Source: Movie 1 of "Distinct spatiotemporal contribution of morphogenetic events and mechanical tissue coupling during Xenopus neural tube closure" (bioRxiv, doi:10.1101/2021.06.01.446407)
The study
The authors use live imaging, single-cell tracking, optogenetics and loss-of-function experiments in Xenopus laevis embryos to study the tissue movements and forces involved in closing the neural tube.

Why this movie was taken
It is part of the basic description of cell movements in the dorsal half of an embryo with no knockdown, filmed from about stage 12.5-13. Nuclei carry fluorescent histone (GFP in the legend, RFP in the main text; shown yellow here). Stacks of 50-60 planes, 8 µm apart, were taken with a 10X objective every 3 min; recordings lasted 2-4 h. Spots are computer-tracked cells, manually curated, not a fluorescent signal. In the first part, all tracked neuroepithelial cells are cyan, with tracks as magenta lines. In the second part, spots are coloured by position in the neural plate: cyan caudal, red rostral. The two parts follow one another in the file, so frame number is not continuous time. No clock or scale bar is visible in the two frames checked.

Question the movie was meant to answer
How do neural plate cells move during neurulation, and what happens to the overall shape and position of the caudal and rostral groups?

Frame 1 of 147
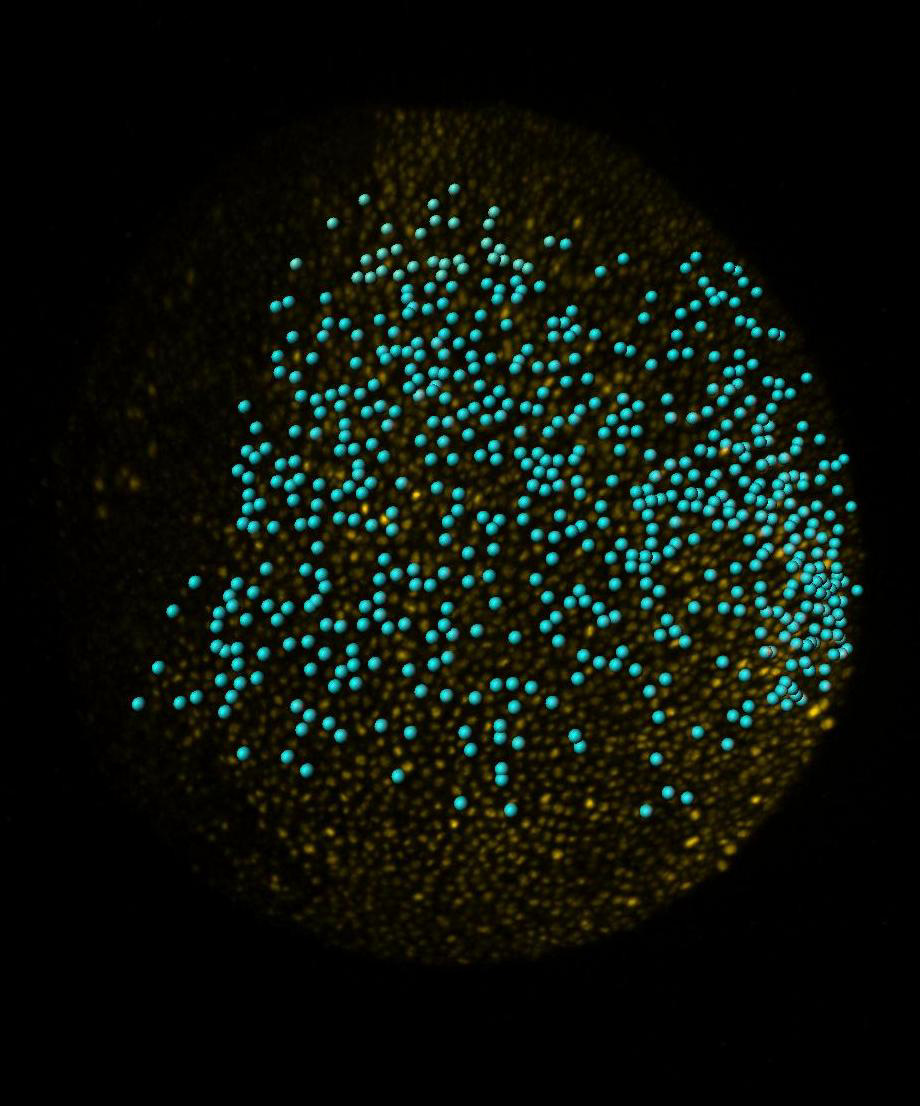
The embryo is at the onset of neurulation: its neural plate is still a broad, open sheet of neuroepithelium across the dorsal surface, bordered by non-neural ectoderm. Tracked neuroepithelial cells spread over most of the visible dome, and neither a midline groove nor raised folds can be made out among the nuclei, which fits stage 12.5-13. Fluorescent histone marks nuclei only, so cell outlines, apical areas and the underlying notochord and somitic mesoderm are not shown.

From other work in Xenopus, the plate narrows and lengthens as cells intercalate toward the midline under planar cell polarity control (convergent extension), while actomyosin shrinks apical surfaces and helps bend the sheet. The folds then rise, meet and fuse into the tube that becomes brain and spinal cord. Intercalation is generally strongest caudally, in the prospective spinal cord, so the rostral and caudal plate may move differently; tracking single cells tests this.

Nuclei fill the gaps between tracked cells, so these gaps are untracked tissue, not holes. The crowding of tracked cells near one edge of the embryo may be real, but the curved surface seen obliquely would also compress them. With no tracks yet, neither direction of movement nor the head-tail axis can be read from cell behaviour.

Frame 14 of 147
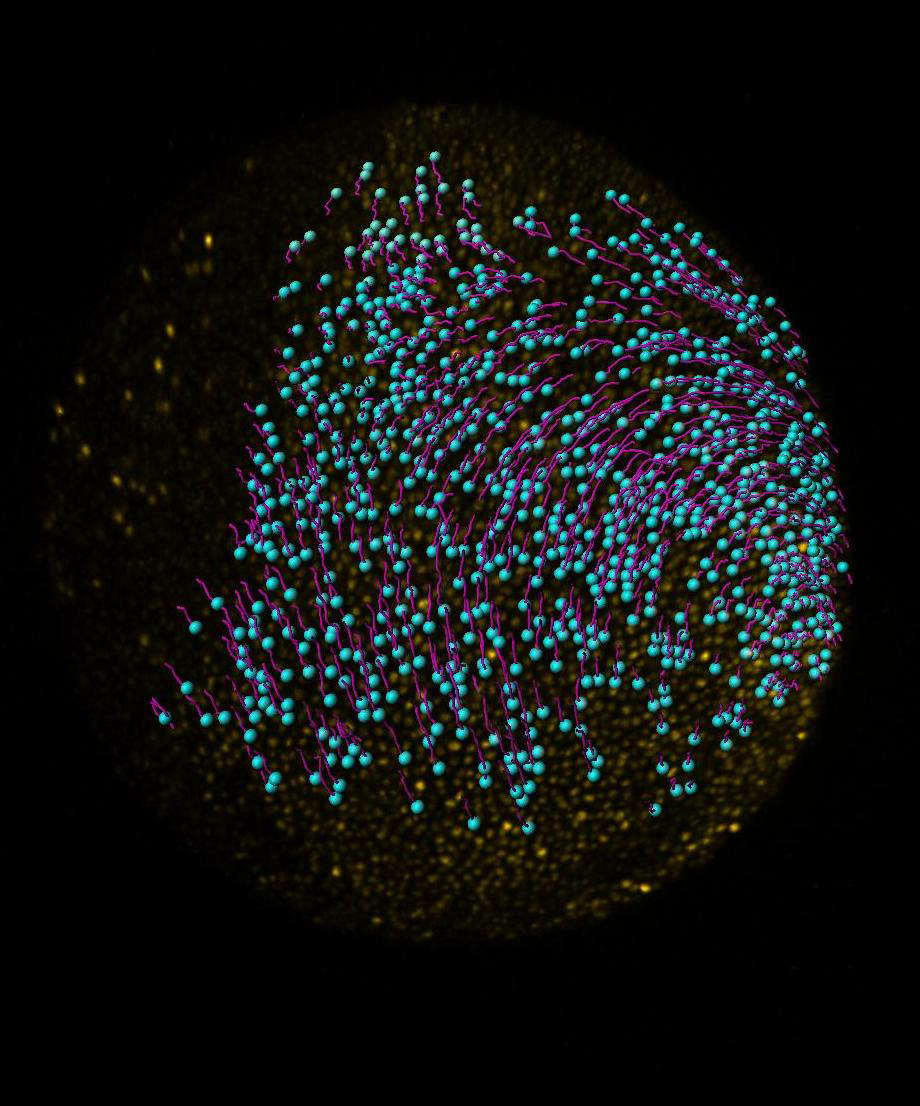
The neural plate cells have begun large, coordinated movements, with neighbours travelling on nearly parallel paths, as expected of a connected epithelium rather than independently migrating cells. The first long tracks appear on one flank, where cells sweep inward from the embryo's edge. Cells in the central and opposite parts of the plate first make short hooks, then turn and move together toward one end, while a smaller group moves toward the other end. The inward-moving cells curve into the main stream, so the sheet seems to gather from the side while spreading along one axis.

This resembles convergent extension, probably driven by intercalation in the plate and deeper axial mesoderm. However, the flanks are unequal in opposite ways along the plate: near the end that fewer cells approach, the sweeping flank moves in further, whereas toward the other end the opposite flank does. With the shared early turn, this suggests that slow rotation or drift of the embryo contributes. Nuclear tracks alone cannot show neighbour exchange or apical constriction. The denser spots do not measure proliferation, because many appear at once in the first interval and must be added tracks, although the study's lineage-coloured tracking (Movie 2) shows that some cells also divide. Head and tail remain unassigned.

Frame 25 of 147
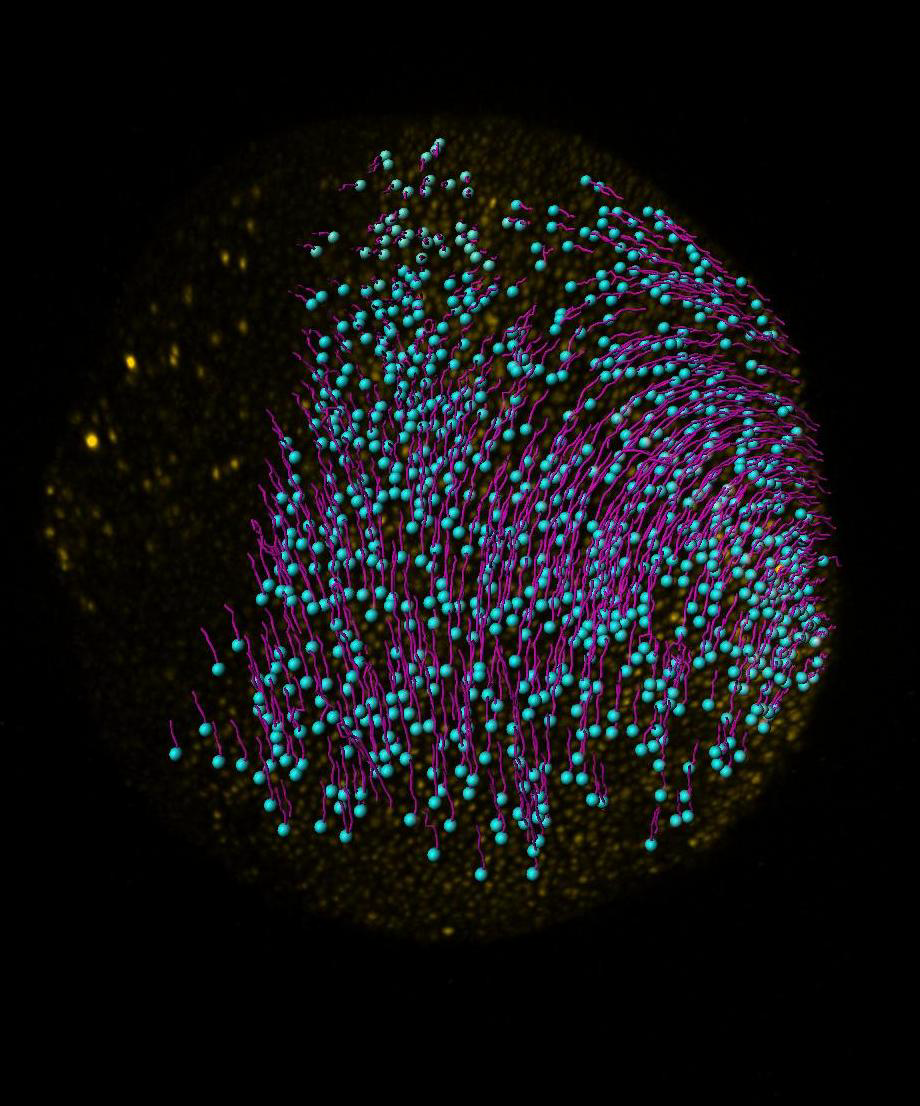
The neural plate is now narrowing and lengthening together at a nearly steady rate, while the sheet's travel along its axis speeds up late in the interval. The cells at the advancing end keep moving outward while those at the opposite end, after a small early shift the other way, barely change position, so the tissue between them stretches. Central cells, which earlier hooked and turned, now follow long, nearly straight, parallel paths. The strongly curving flank still feeds cells into this stream, and the other flank also moves inward, less strongly near the lagging end.

A rigid turn of the embryo could carry all the cells, but would not easily explain one end lagging while both flanks converge. This strengthens the case for convergent extension, probably through cell intercalation in the plate and in the mesoderm beneath it. Some drift or oblique viewing may still exaggerate the one-sided sweep. Paths rarely cross, so any neighbour exchange must be gradual. No midline groove or fold contact is evident, and head and tail still cannot be assigned.

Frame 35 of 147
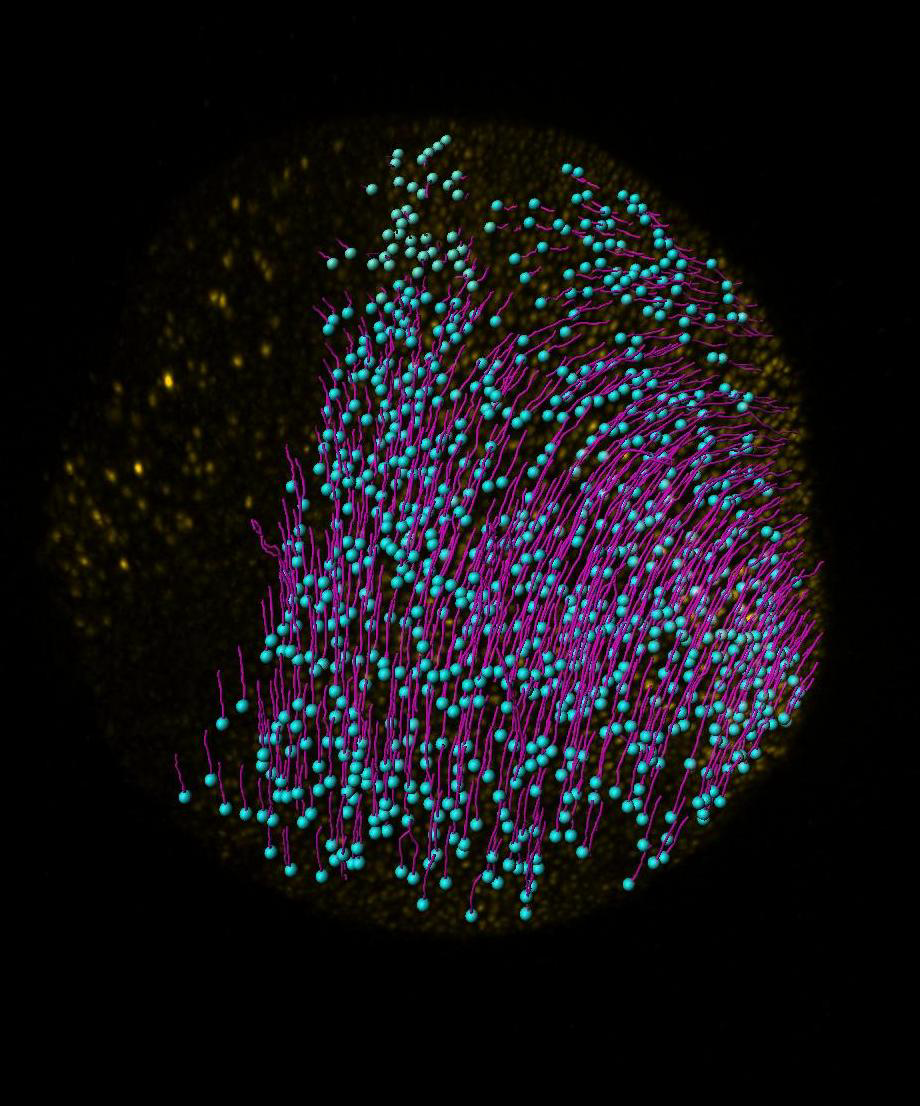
The plate keeps narrowing and lengthening at a fairly steady pace, but deformation is uneven. Cells at the lagging end hold their place, those further along move progressively faster, and mid-plate cells travel at least as far as the leading ones. Stretching is therefore concentrated between the lagging end and mid-plate, where both flanks also close in most, leaving a tapering strip. The leading half is mainly carried forward, although the curved surface may hide some of its advance.

This pairing of local narrowing with local lengthening is what intercalation should produce, probably with help from mesoderm below. A transverse row of mid-plate cells stays recognisable as it advances, arguing against wholesale mixing.

Untracked nuclei beyond the weaker flank, probably in non-neural ectoderm, also move toward the plate. Opposed inward movement on both sides argues against rotation as the main cause. The tapering end is perhaps caudal, but no fold contact is evident.

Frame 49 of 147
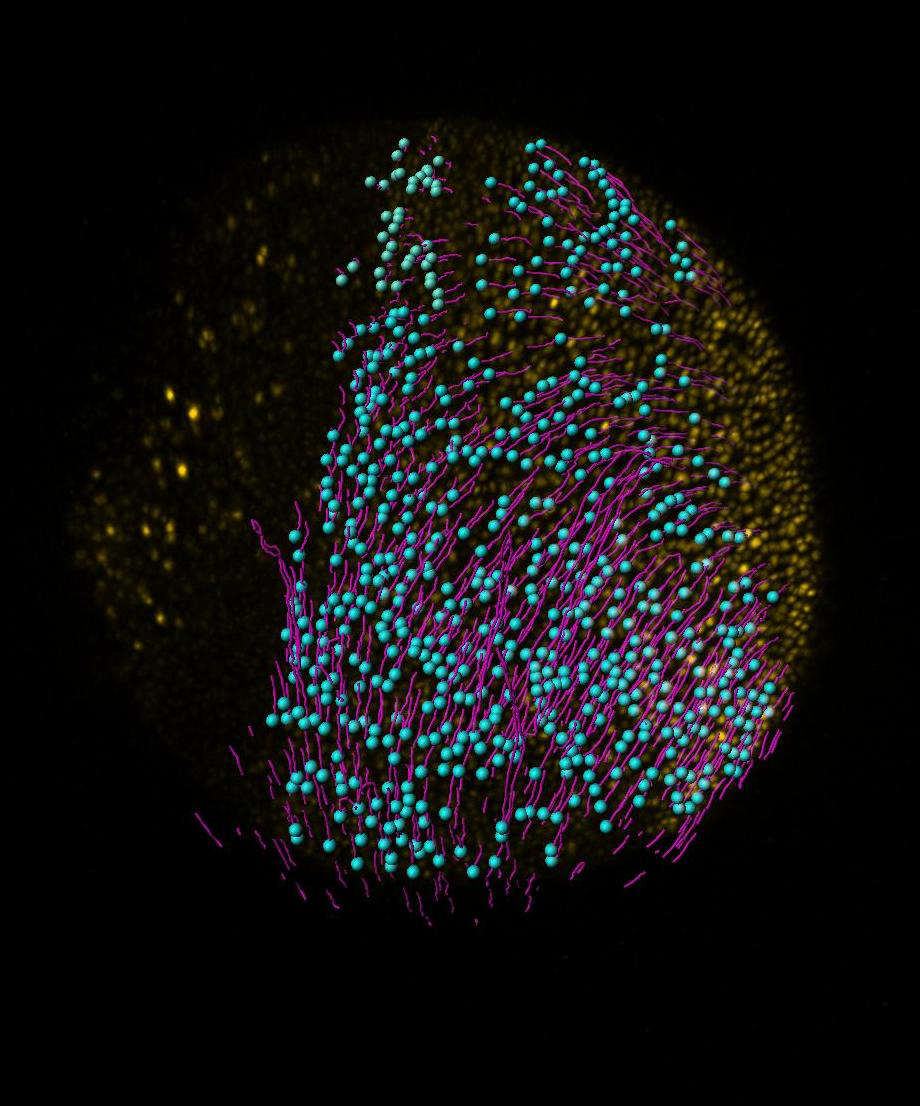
The neural plate is still converging at an undiminished rate, but its lengthening and its movement along the long axis are slowing. The transverse row of mid-plate cells advances fastest early in the interval and in smaller steps later. Paths now tilt more toward the midline: the weaker flank bends inward at the broad leading end, while cells on the stronger flank near the tapered end move inward and slightly away from the mid-plate. Late on, the plate also shifts sideways toward the weaker flank, so part of this tilt is drift or roll. Cells at the tapered end barely advance but crowd into a narrower band.

Narrowing is thus gaining weight relative to lengthening. This probably reflects continued intercalation with growing medial pull, perhaps from apical constriction, which nuclei cannot show. Closely spaced untracked nuclei, probably non-neural ectoderm, now occupy the ground vacated by the stronger flank, so the surface sheet follows the plate.

The leading end has not retreated. Spots are lost there gradually, probably because cells curve out of view, and the whole front goes at once in the last frame, when the visible head end of the embryo is also cut short. Its breadth suggests it is rostral, and fold contact is still not evident.

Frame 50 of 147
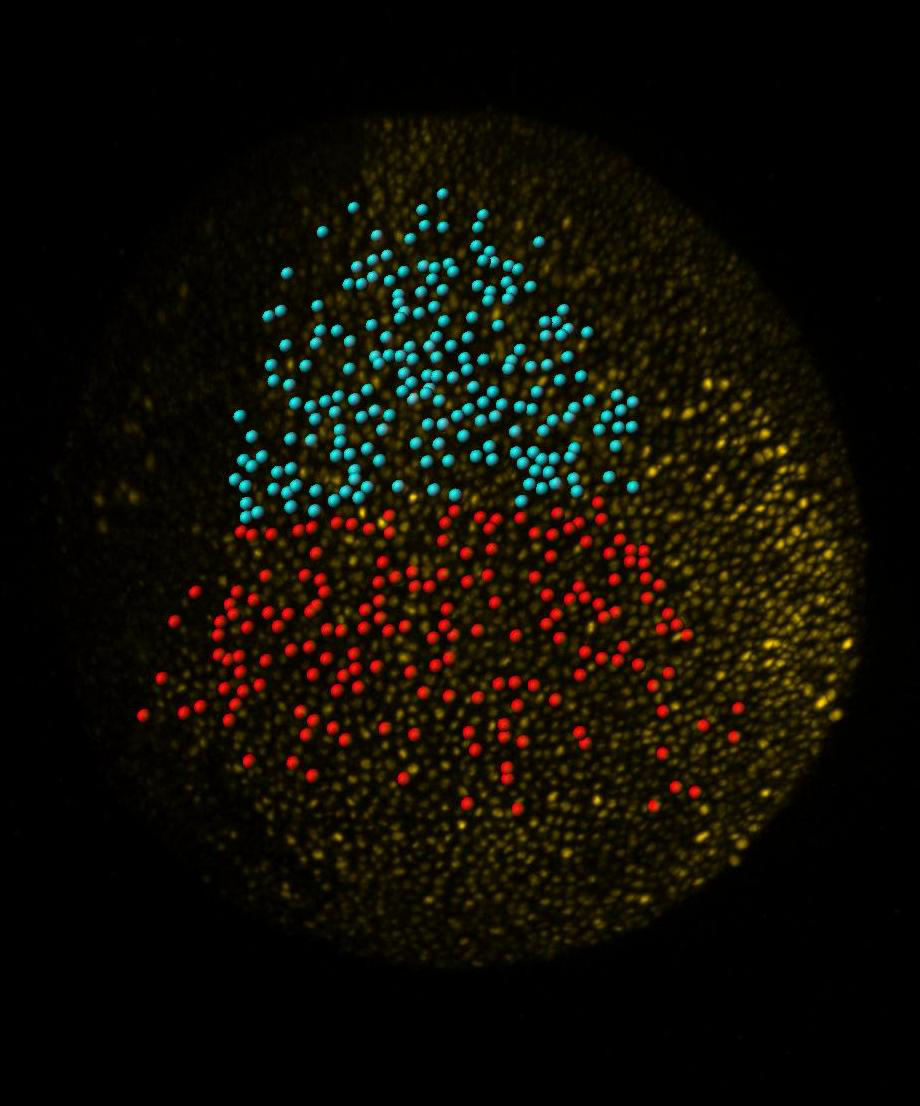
The neural plate is again a broad, open sheet, because the movie has cut to its second part. The abrupt rearrangement of cells is not a tissue movement: the untracked nuclei match those of the opening frame, so the same embryo is shown from the start again, only very slightly turned. Neuroepithelial cells are now sorted by position: a caudal group tapers toward the tail, and a rostral group flares toward the head. They meet along a nearly straight transverse line across continuous tissue, with no groove or fold contact evident. This line is an analytical division, not a visible tissue boundary.

In the first part, then, the tapering, lagging end was caudal and the broad, advancing end rostral, as I guessed. The strongest stretching there was in caudal to mid-plate tissue, matching the caudal bias of convergent extension known from other work. Many of the cells that swept in from the stronger flank belong to neither group now, so they may lie at the plate border or in the surface ectoderm.

The sparser rostral spots may only reflect fewer tracked cells, since untracked nuclei fill the gaps. These outlines are the baseline for judging whether each group narrows, lengthens or is simply carried along.

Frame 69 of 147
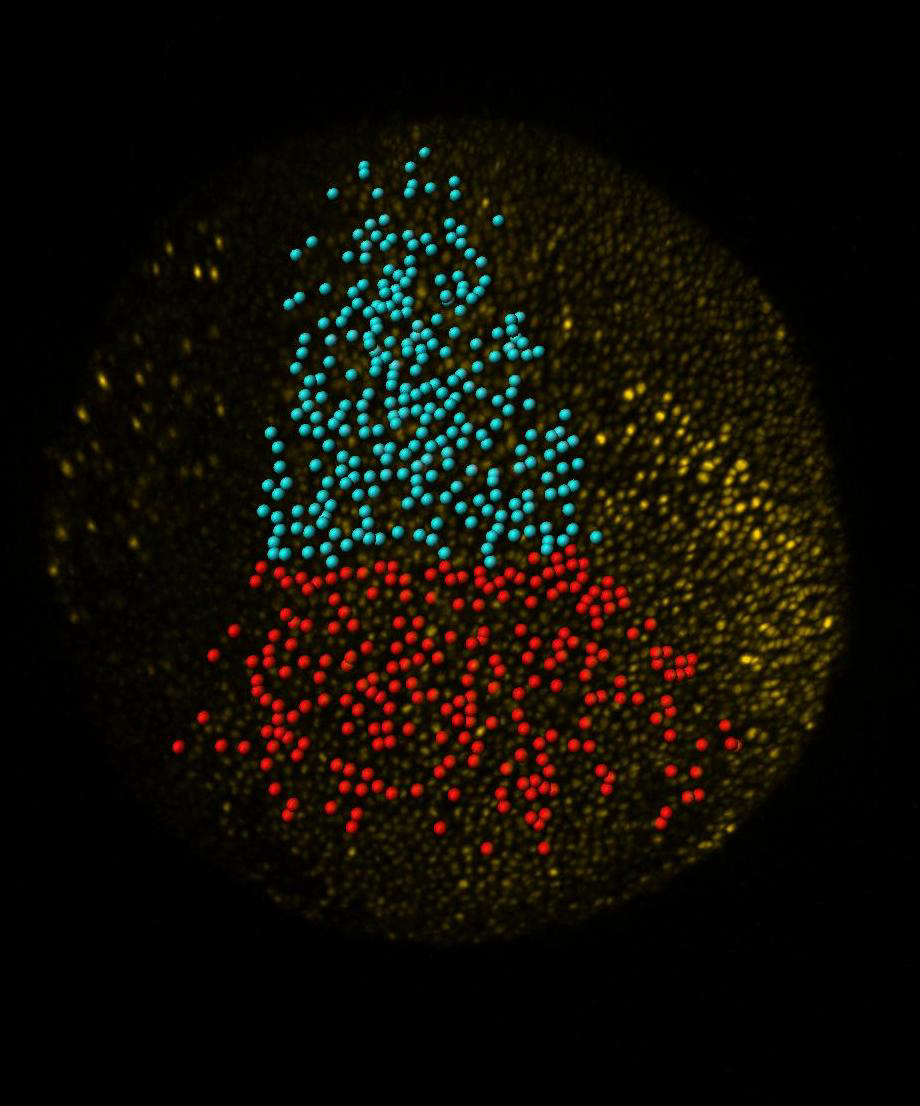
The two regions of the neural plate are behaving differently: the caudal group is undergoing convergent extension, while the rostral group is mostly carried headward. Caudal cells draw in from both flanks, and their group becomes about a fifth narrower beside the rostral group, a quarter narrower elsewhere, and a quarter to a third longer. Their tail end moves caudally for most of the interval, then nearly stops; the caudal-rostral border shifts little at first, then steadily headward. The rostral group keeps nearly the same length as both its borders advance together, and narrows only modestly, mainly near the caudal group.

The border stays transverse without evident mixing, so caudal extension probably comes from local intercalation, helped by mesoderm, and pushes the rostral plate forward. Untracked nuclei beside the plate follow inward, suggesting that non-neural ectoderm moves with it.

Opposite motion of the two ends argues against simple drift. Tracked cells become more numerous, partly because tracks are added within the first interval and partly through division, which the study's lineage-coloured tracking (Movie 2) finds in both regions; division adds cells but does not explain the narrowing. No fold contact is evident.

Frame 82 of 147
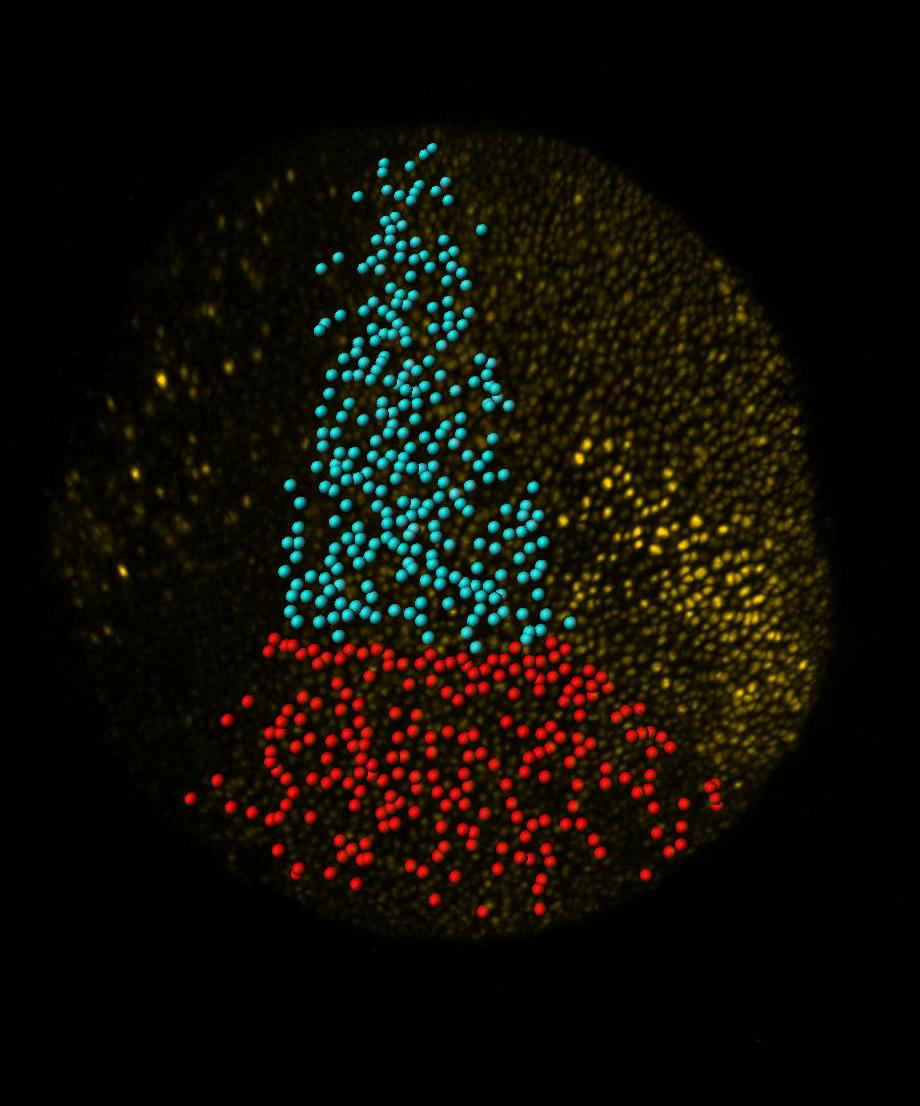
The caudal neural plate keeps converging and extending at a nearly steady rate, while the rostral plate is still pushed headward with little change in shape. The caudal group becomes roughly a fifth longer and a fifth narrower. Headward displacement rises gradually from almost none at the tail tip to its greatest near the caudal-rostral border, so extension is spread along the group rather than generated at one growing end. That pattern fits distributed intercalation, probably aided by axial mesoderm, although neighbour exchange is not resolved.

The tail tip has now nearly stopped moving caudally, so most added length goes headward; surface curvature may hide some tailward movement. The rostral group narrows only slightly, mostly beside the border, and its front advances a little less than its rear. This could be mild compression by the extending caudal plate, or foreshortening on the curved head. Untracked nuclei on both flanks, probably non-neural ectoderm, still follow inward. The border remains unmixed, and fold contact is not evident.

